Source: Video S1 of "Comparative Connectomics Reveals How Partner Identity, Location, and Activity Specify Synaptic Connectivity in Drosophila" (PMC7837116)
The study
The authors ask how neurons in the Drosophila nerve cord come to connect with particular partners, using live imaging, electron microscopy reconstruction, calcium imaging and behaviour in a larval touch and vibration circuit.

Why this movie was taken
It is the basic description of unmanipulated development of two partner cell types in the ventral nerve cord of an intact embryo. Left panel (grey): mechanosensory (chordotonal) neurons, whose axons are presynaptic, labelled with membrane tdTomato (iav-GAL4). Middle (grey): Basin interneurons, their postsynaptic partners, labelled with membrane GFP (R72F11-LexA). Right: merge, mechanosensory red, Basin green. The embryo carries the mhc[1] mutation, which as a homozygote stops muscle contraction. Each frame is a maximum projection of a spinning-disk confocal stack (1 µm steps). Brightness was corrected for rising fluorophore expression, so it does not report expression level. Imaging began about 13 h after egg laying; the printed clock (HH:MM) runs from 00:00 to 11:59, about 4 min per frame on average. Scale bar 10 µm.

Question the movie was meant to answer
How do the axons and dendrites of these two cell types grow, and how much space does each explore during development?

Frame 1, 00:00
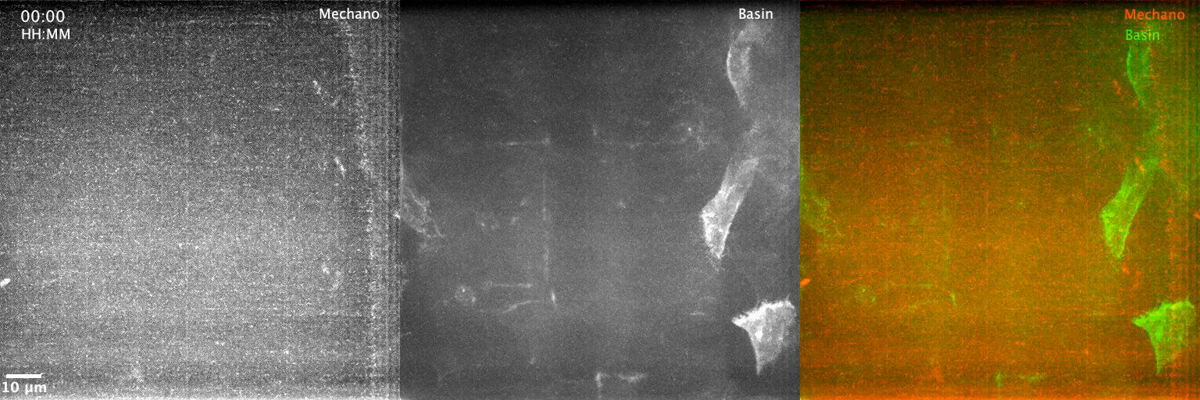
The circuit being filmed is the first relay of touch and vibration sensing in the Drosophila larva. Chordotonal neurons sit in the body wall, where stretch-sensitive endings detect vibration, and send axons into the ventral nerve cord. There they synapse onto the dendrites of Basin interneurons, which pool mechanosensory (and in some types nociceptive) input and help trigger escape behaviour. To connect, axon and dendrite must reach the same strip of neuropil in each segment. The movie asks how each arbor gets there and how much territory it samples, with the mhc[1] background meant to keep muscle contractions from moving the embryo.

At about 13 h after egg laying, the Basins are already laid out segment by segment. Faint round cell bodies, about 5–6 µm across, lie laterally; thin straight neurites run from their level to the midline edge and meet faint longitudinal processes, probably axons. No branched dendrites are visible. The chordotonal channel is mostly amplified background, with bright specks toward the side and no axon traceable into the cord. In other work, sensory axons are already forming terminals at this age (PMC2690435), so they are probably present but too weakly labelled. The brightest cells, at the lateral edge, are sheet-like, spiky-edged and up to about 30 µm long, far larger than a Basin body, so they are probably off-target non-neuronal cells.

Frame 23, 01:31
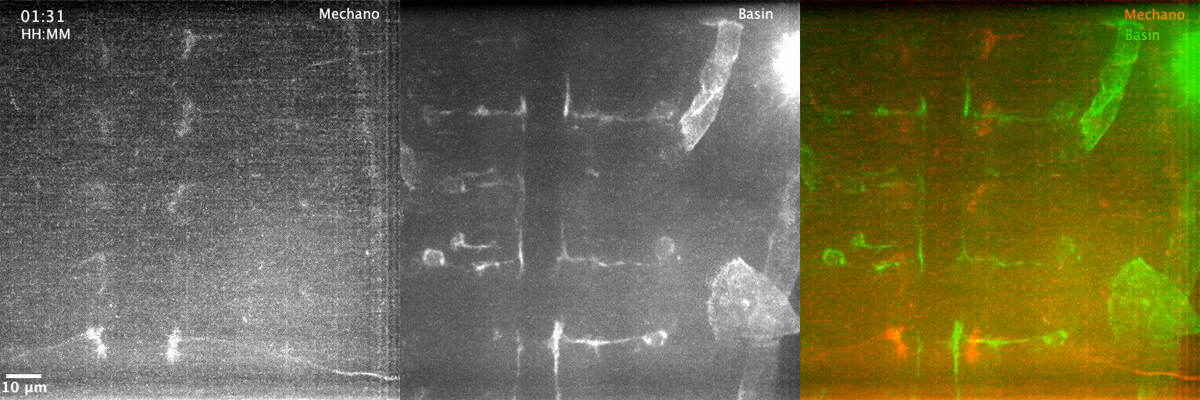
Chordotonal terminals now become visible beside Basins that are already in place, each partner at its segmental address. Basin cell bodies, about 5 µm across, lie laterally, and each sends a neurite straight to the midline edge, where it joins a longitudinal process, probably the axon. Much of their sharpening is rising GFP, but some longitudinal processes look longer, and short side twigs roughen the transverse neurites, possibly the first dendritic branches.

Chordotonal terminals appear in place, paired across the midline and repeated by segment, the first by about 00:37, and the clearest incoming axons become traceable only afterwards. That order suggests the axons had arrived before their tdTomato was detectable. The terminals sit some 4–7 µm lateral to the Basin longitudinal processes, level with the transverse neurites, so the partners are near each other; a projection cannot show contact. The cord also shifts along its axis by about 9–12 µm and segment spacing shortens by some 5–7%, so condensation has probably begun, with embryo drift a possible addition.

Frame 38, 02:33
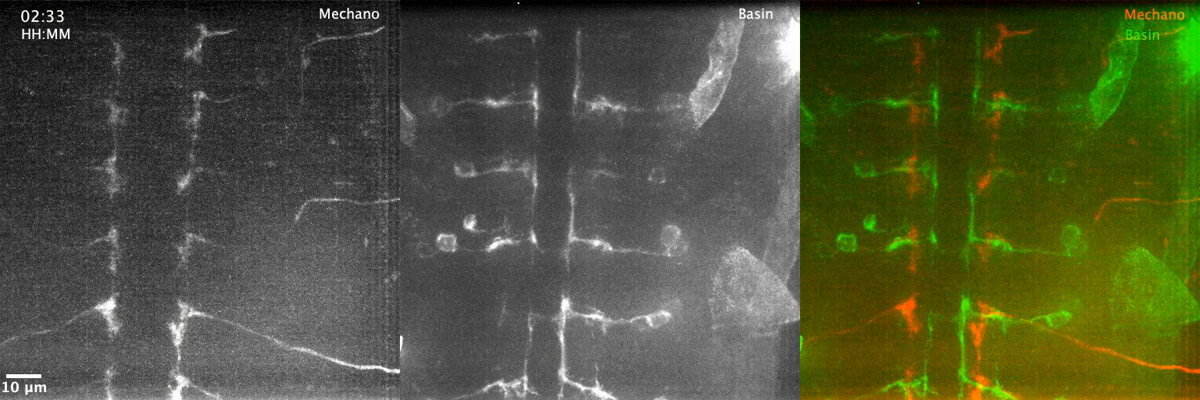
Both partners now elaborate arbors at addresses they already held. Each chordotonal axon enters from the side and bends into a terminal about 10 µm long, running along the cord. The terminals form a column per side with gaps between segments. Much of the weaker segments' gain is probably rising tdTomato, but the brightest terminals change shape too: lobes remodel, and one sends out a thin, roughly 4 µm process at the end, perhaps an exploratory filopodium.

Basin neurites grow more clearly. Two longitudinal processes lengthen gradually, from about 11 to 18 µm, toward the neighbouring segment. The side twigs thicken into small tufts on the medial part of the transverse neurites, supporting their identity as early dendrites. These tufts overlap or flank the axon terminals in projection, so the dendrites may be sampling the neuropil their partners occupy.

Segments farther down the cord shift more than those at the opposite end, shortening the visible segment spacing by about 6%, which favours condensation over pure drift.

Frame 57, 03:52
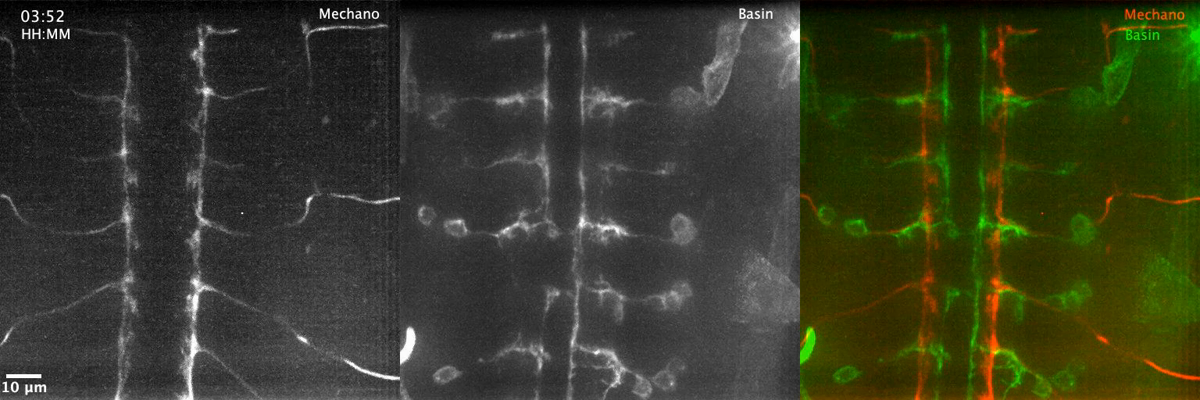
Both cell types are now linking their segmental units into longitudinal pathways. Basin processes close an approximately 8 µm gap between neighbouring segments by about 03:28, apparently extending from both edges, and most of the tract becomes continuous; one gap persists on the other side. Chordotonal terminals likewise fill most gaps between segments. Growing terminal branches probably contribute, but rising tdTomato could reveal thin links already present, as it probably does for the newly traceable incoming axons.

Basin dendrites extend along the cord as well as across it. One side branch grows from about 3 to 6–7 µm by 03:11, then changes little: faster outgrowth followed by apparent stabilisation. Branches cluster on the medial neurite beside the chordotonal tract, leaving the stretch toward the cell body nearly bare, so exploration looks local, probably guided by positional cues or partner contact.

Segment spacing shortens by another 10% or so, while the left and right chordotonal columns stay about 20–21 µm apart and the Basin tracts come only slightly closer, from about 11.0 to 10.4 µm. The cord is therefore mainly shortening, further supporting condensation.

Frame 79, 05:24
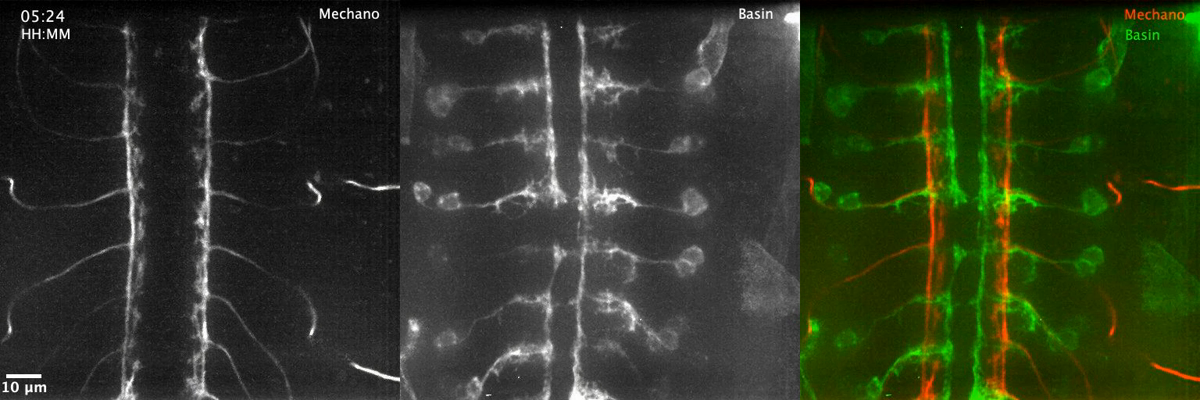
Both partners now fill in territory they already hold rather than claiming much more. Chordotonal axons resolve into a smooth, straight fascicle bearing short lobes and parallel strands almost only on its medial side, facing the Basin tract. This one-sided branching suggests a mediolateral cue; in other work, Slit acting through Robo receptors sets how far from the midline sensory axons terminate, whereas Semaphorin/Plexin signalling sets their dorsoventral layer (PMC2690435).

Basin tufts become denser with twigs and fine loops, while the fullest one stays roughly 13 µm wide across the cord and gains only 2–3 µm along it. A downward branch in the next segment keeps its approximate 8 µm reach but curls, so exploration looks local. The Basin tracts draw toward the midline, from about 10.4 to 9.3 µm apart, while the chordotonal fascicles do not. At one level a faint thread crosses between them around 04:15–04:40, then fades; it may be an exploratory branch or one leaving the imaged depth.

The remaining tract gap persists beside a hemisegment whose Basin neurite is barely detectable, so it may reflect missing label rather than failed growth.

Segment spacing shrinks about 15% more, and incoming axons arch as their entry points move relative to the peripheral nerves, strengthening the case for condensation. The axon breaks are probably stretches leaving the imaged depth.

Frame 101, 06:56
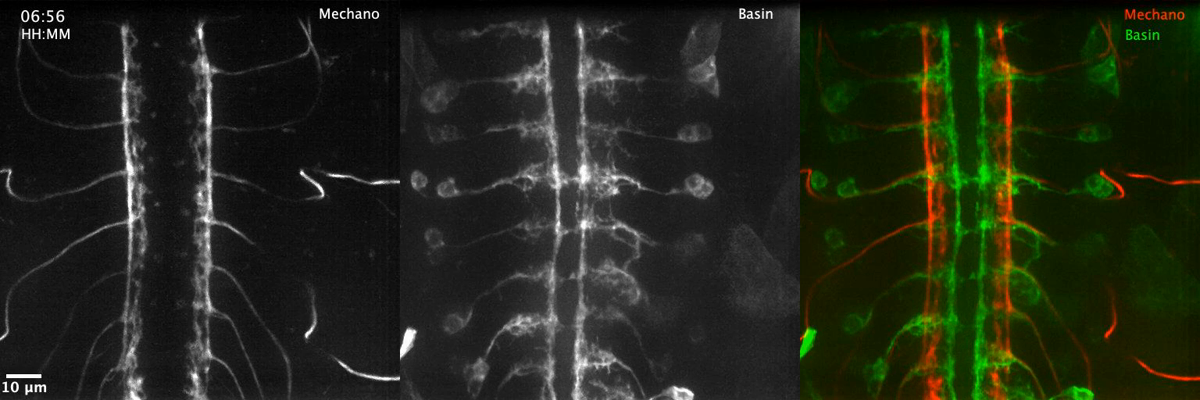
The Basin axon tract now becomes continuous on both sides. Across the last gap, about 12 µm, fine extensions reach in from both edges from about 05:28, a thin line spans it by about 06:05, and it thickens until it resembles its neighbours by 06:56. This staged closure favours outgrowth from both sides, although a faint process crossing the detection threshold unevenly remains possible; later thickening may reflect membrane addition, joining axons or more GFP. From about 06:00 a Basin process also links the left and right tracts at one segmental level.

Basin dendrites now start to bridge segments. The curling branch keeps an approximate 7–8 µm reach, yet its tip meets the next segment's tuft in projection, largely because segment spacing falls another 10% or so: condensation brings neighbouring arbors together. Other contacts involve growth: fine twigs emerge along the cord from the fullest tuft, mostly after 06:26. The tufts also become lacier, suggesting local branching.

Chordotonal axons keep their tract position and medial strands, so Basins remodel more. Several Basin cell bodies fade while their neurites persist, consistent with moving out of the imaged depth rather than dying.

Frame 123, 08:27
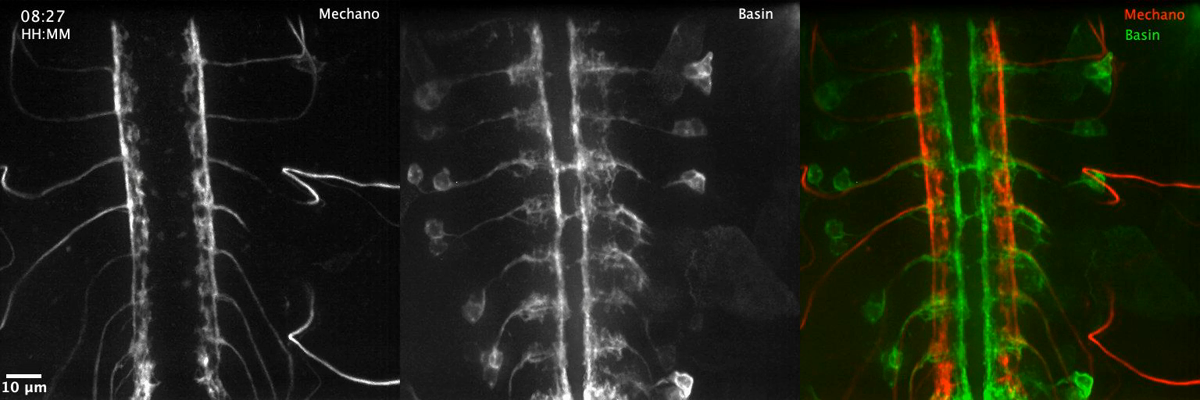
Dendrite growth now goes mostly into local branching, while the layout of the two partner tracts holds. In the hemisegment whose tract gap closed last, a sparse Basin tuft fills out gradually from about 07:25 into a denser basket of forks and loops and extends a few micrometres along the cord. The neighbouring neurite toward the tail carries only a few short twigs, while the one beyond it already bears a dense tuft, so hemisegments are out of step, perhaps through cell subtype, timing or incomplete labelling. Fine twigs toward the neighbouring segment persist, suggesting that some extensions are being stabilised.

Basin links between the left and right tracts hold at two segmental levels, the second sharpening by 07:41, and a faint third is glimpsed in some frames. They are probably commissural branches, though growth and brightening cannot be separated.

Chordotonal axons keep a smooth lateral fascicle, but their medial strands open into more distinct lobes and loops, probably maturing terminal branches. Segment spacing shortens only slightly, with almost no change through the middle segments, so condensation is slowing and further dendritic overlap must depend more on growth.

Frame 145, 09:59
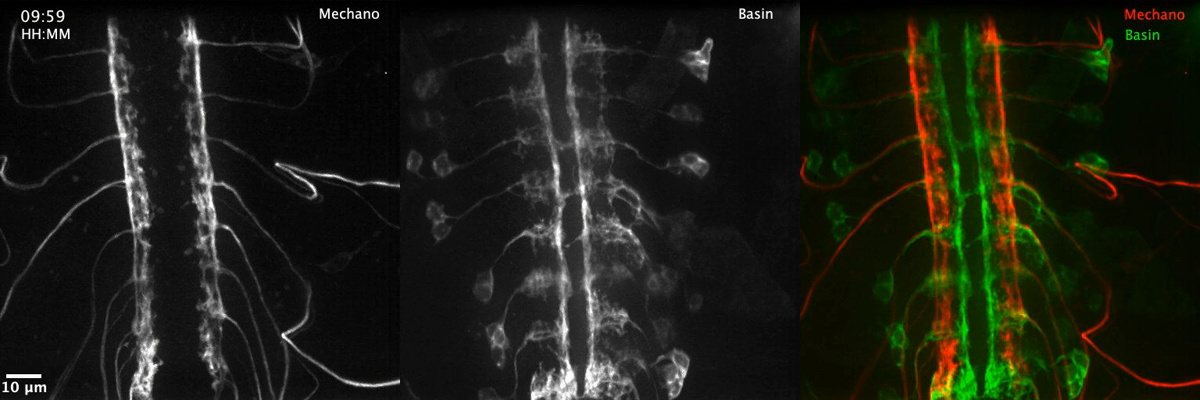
Dendritic branching now builds up on a Basin that had lagged. Its neurite, with only a few short twigs at 08:27, bears more by about 09:13 and a small spiky tuft by 09:59, most only about 2–4 µm long and confined to the medial part. This gradual gain supports staggered filling-in over a permanently sparse cell, though sharper focus may contribute. Opposite it, the Basin fan gains finer, finger-like twigs, probably by adding short local branches, while its overall span changes little.

Chordotonal terminals thicken medially, their lobes and loops merging in places into a meshwork beside the lateral fascicle. Axons entering farther down the cord become traceable to their peripheral nerve, supporting my earlier reading that the breaks were out-of-depth stretches.

The thin third link between the Basin tracts becomes clearer. The upper link fades, but so do neighbouring neurites and cell bodies, so depth change is likelier than pruning. The middle segments shift some 5–7 µm headward with little change in spacing, so condensation there has nearly stopped. The peripheral nerves beside them move only about 1 µm along the axis, so the cord is sliding within the body, probably because it still shortens nearer the head.

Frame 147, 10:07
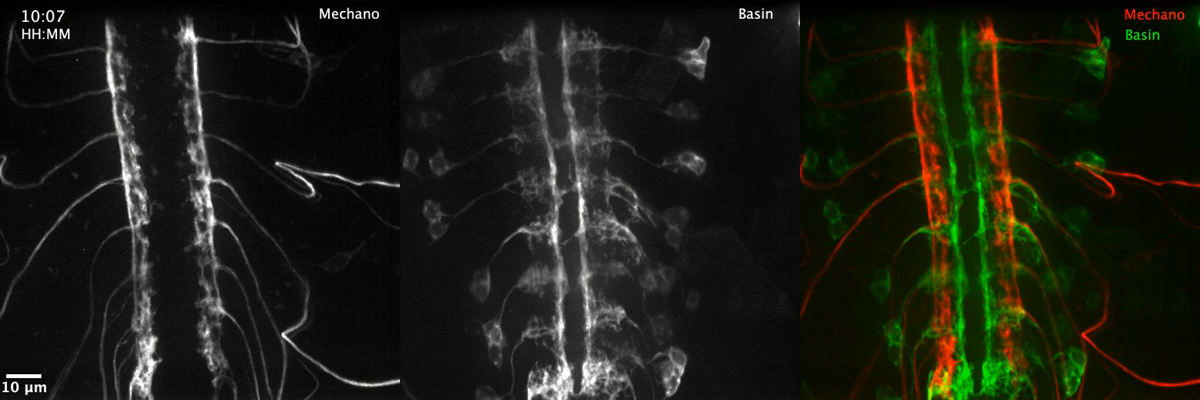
Neither partner visibly claims new territory in these eight minutes. The Basin dendrites keep their reach and main branches: the lagging tuft still carries its short twigs on the medial neurite, and the fuller fan opposite it keeps its outline. Small differences at the twig tips are no larger than the changes between neighbouring frames, so they could be filopodial turnover or slight focus shifts. The thin Basin process linking the two tracts at the third level also persists, which makes a passing filopodium less likely, though eight minutes cannot show that it is permanent.

Chordotonal axons likewise hold their lateral fascicles and medial meshwork, and segment spacing barely changes. The main scaffold is therefore stable on a scale of minutes, while the dendritic filling-in seen earlier took tens of minutes. Any synapse formation now under way would be invisible with these membrane labels.

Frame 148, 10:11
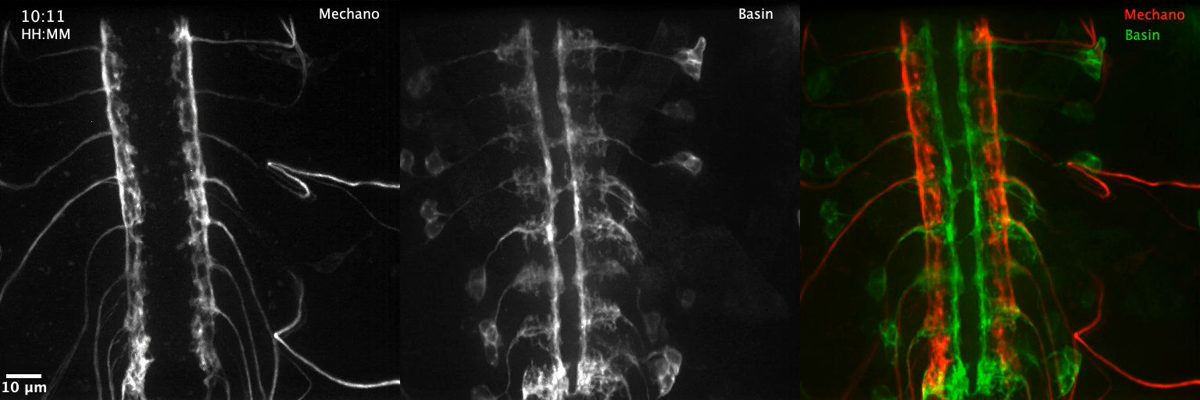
The embryo or cord appears to have shifted as a unit, while neither partner visibly remodelled. Both chordotonal tracts move about 1.5 µm sideways together, and the peripheral nerves move slightly farther in the same direction, with almost no change in segment spacing. That fits a small drift or roll better than further condensation. The cause is unclear.

One incoming chordotonal axon nearly loses its middle stretch within four minutes, but its cord-side root and peripheral end both remain, without beading or fragments. It has therefore probably left the imaged depth rather than broken or been pruned, as I inferred for earlier gaps. Several Basin cell bodies on the opposite side also dim while the main tracts persist, which a tilt could explain.

The chordotonal medial lobes and loops still match one by one, and the Basin fans, lagging tuft and third-level cross-link remain. The central scaffold thus holds its layout through the movement.

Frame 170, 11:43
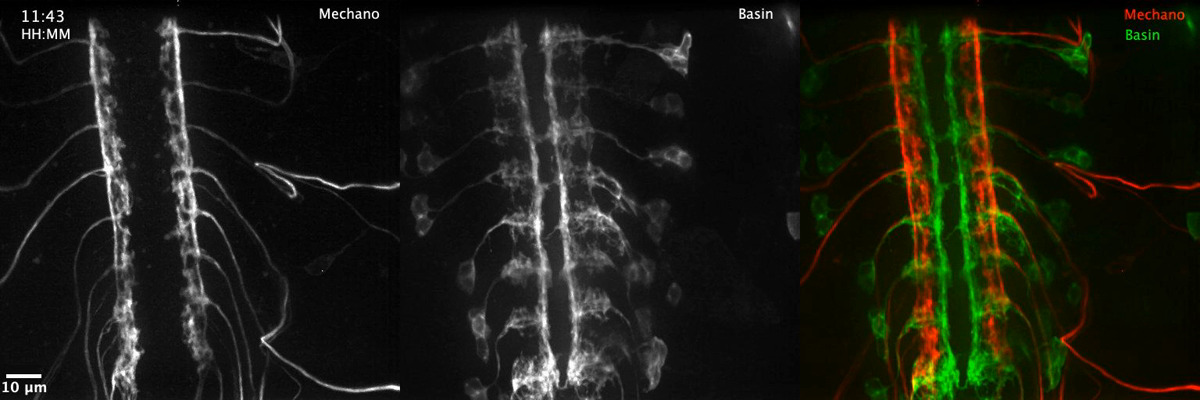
The two partners now consolidate more than they explore. Over 90 minutes the chordotonal axons keep their lateral fascicles, and most larger medial lobes and loops can be matched one by one, including an open loop that stays beside the fascicle throughout. Earlier remodelling has given way to a largely stable terminal framework, probably held by adhesion and maturing synapses, although these membrane labels cannot show synapses.

The lagging Basin tuft looks fuller, suggesting that short local branching continues, while the mature fan opposite keeps its span. Part of this gain may be focus, because tufts and cell bodies nearer the other end of the cord also sharpen.

The axon that nearly lost its middle stretch at 10:11 is traceable again by 10:15 along the same course, so it was out of the imaged depth, not broken. Cord and peripheral nerves drift sideways together by about 3.5 µm, so the embryo is moving. The cord also slides about 2.3 µm headward until about 10:53, while the nerves do not, and then stops: the last of the shortening, probably nearer the head. Segment spacing here barely changes, leaving further overlap to local growth.

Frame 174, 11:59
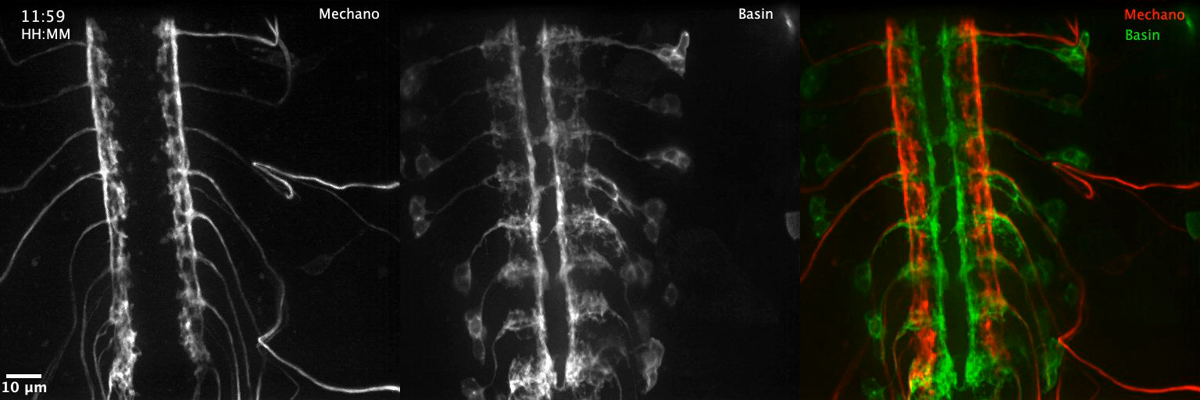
Neither partner visibly claims or gives up territory in these last 16 minutes. The chordotonal medial lobes and open loops, and even a short knob pointing toward the midline, can be matched from 11:43 to 11:59. The Basin fans and the lagging tuft keep their reach. The cord and peripheral nerves drift sideways together by about 1 µm, with one small partial reversal at 11:55, so this is movement of the embryo, not growth. Such small displacement is consistent with the intended block of muscle contraction.

Over twelve hours, chordotonal terminals branched almost entirely medially from a lateral fascicle that kept its distance from the midline, while the Basin tracts drew together from about 13 to 8 µm apart and their dendrites branched mainly on the medial neurite. Both arbors explored locally and mostly added detail, with condensation bringing neighbouring segments closer. Positional cues probably bring the partners within reach, leaving partner recognition to select synapses there. This movie cannot test that, because it shows neither synapses nor brief filopodial contacts between frames.

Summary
Chordotonal neurons carry touch and vibration signals into the nerve cord, where Basin dendrites must meet their axons in each segment. At 00:00 (about 13 h after egg laying), Basin bodies and neurites are already laid out by segment, while chordotonal axons are undetectable, probably because their label is still weak; the first terminals show by about 00:37. By 03:52 chordotonal terminals form nearly continuous columns lateral to the Basin tracts, and short dendrites sprout from the medial Basin neurites. The last Basin gap closes in stages from 05:28 to 06:56. The cord condenses throughout: segment spacing falls by about 40%, fastest between 03:52 and 05:24 and slowly after 07:00, and the cord slides headward until about 10:53. Meanwhile the Basin tracts draw together from about 13 to 8 µm, while the chordotonal fascicles stay about 20–23 µm apart. By 08:27 Basin dendrites form denser tufts and chordotonal axons bear medial lobes and loops. From 10:07 to 11:59 the main scaffold holds while local twigs still appear. Adhesion or maturing synapses may stabilise it, but neither is visible.

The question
The movie answers this partly. Both arbors grow locally, mainly by adding branches to a position already held. Chordotonal terminals extend along the cord and branch almost only medially from their fascicle (03:52, 08:27, 11:59). Basin dendrites branch on the medial neurite, overlapping the chordotonal column in projection; the fullest tufts soon reach about 13 µm across the cord, then mostly fill in, with some twigs reaching toward neighbouring segments (05:24–08:27). Neither arbor visibly sweeps the wider neuropil. Axon arrival is missed, rising label mimics early growth, several cells overlap, and brief filopodia fall between frames. The total space each cell explores, especially in depth, therefore remains unmeasured.

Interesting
1. Chordotonal lobes face the midline almost exclusively (05:24–11:59). In other work, Slit acting through Robo sets how far from the midline sensory axons stop, and Plexins set their dorsoventral layer (PMC2690435). Whether Robo also restricts the branching side is a guess. Alter Robo in these neurons, or ablate Basins, and measure branch side.

2. Basin hemisegments fill in out of step: one tuft is dense by 06:56, while the adjacent neurite carries only a few short twigs at 08:27 and a small tuft by 09:59. This could reflect Basin subtype, birth time or partner input. I am moderately sure, since focus and label level contribute. Label single identified Basins and compare left–right homologues.

3. Condensation brings neighbouring Basin arbors together: by 06:56 a branch keeping its 7–8 µm reach meets the next segment's tuft in projection. Tissue shortening may therefore enlarge the pool of possible partners. The shortening is well supported; its role in wiring is speculative. Slow condensation, for example by perturbing collagen IV assembly, which changes its rate (PMC10390342), then map synapses by electron microscopy, controlling for direct effects on neurons.

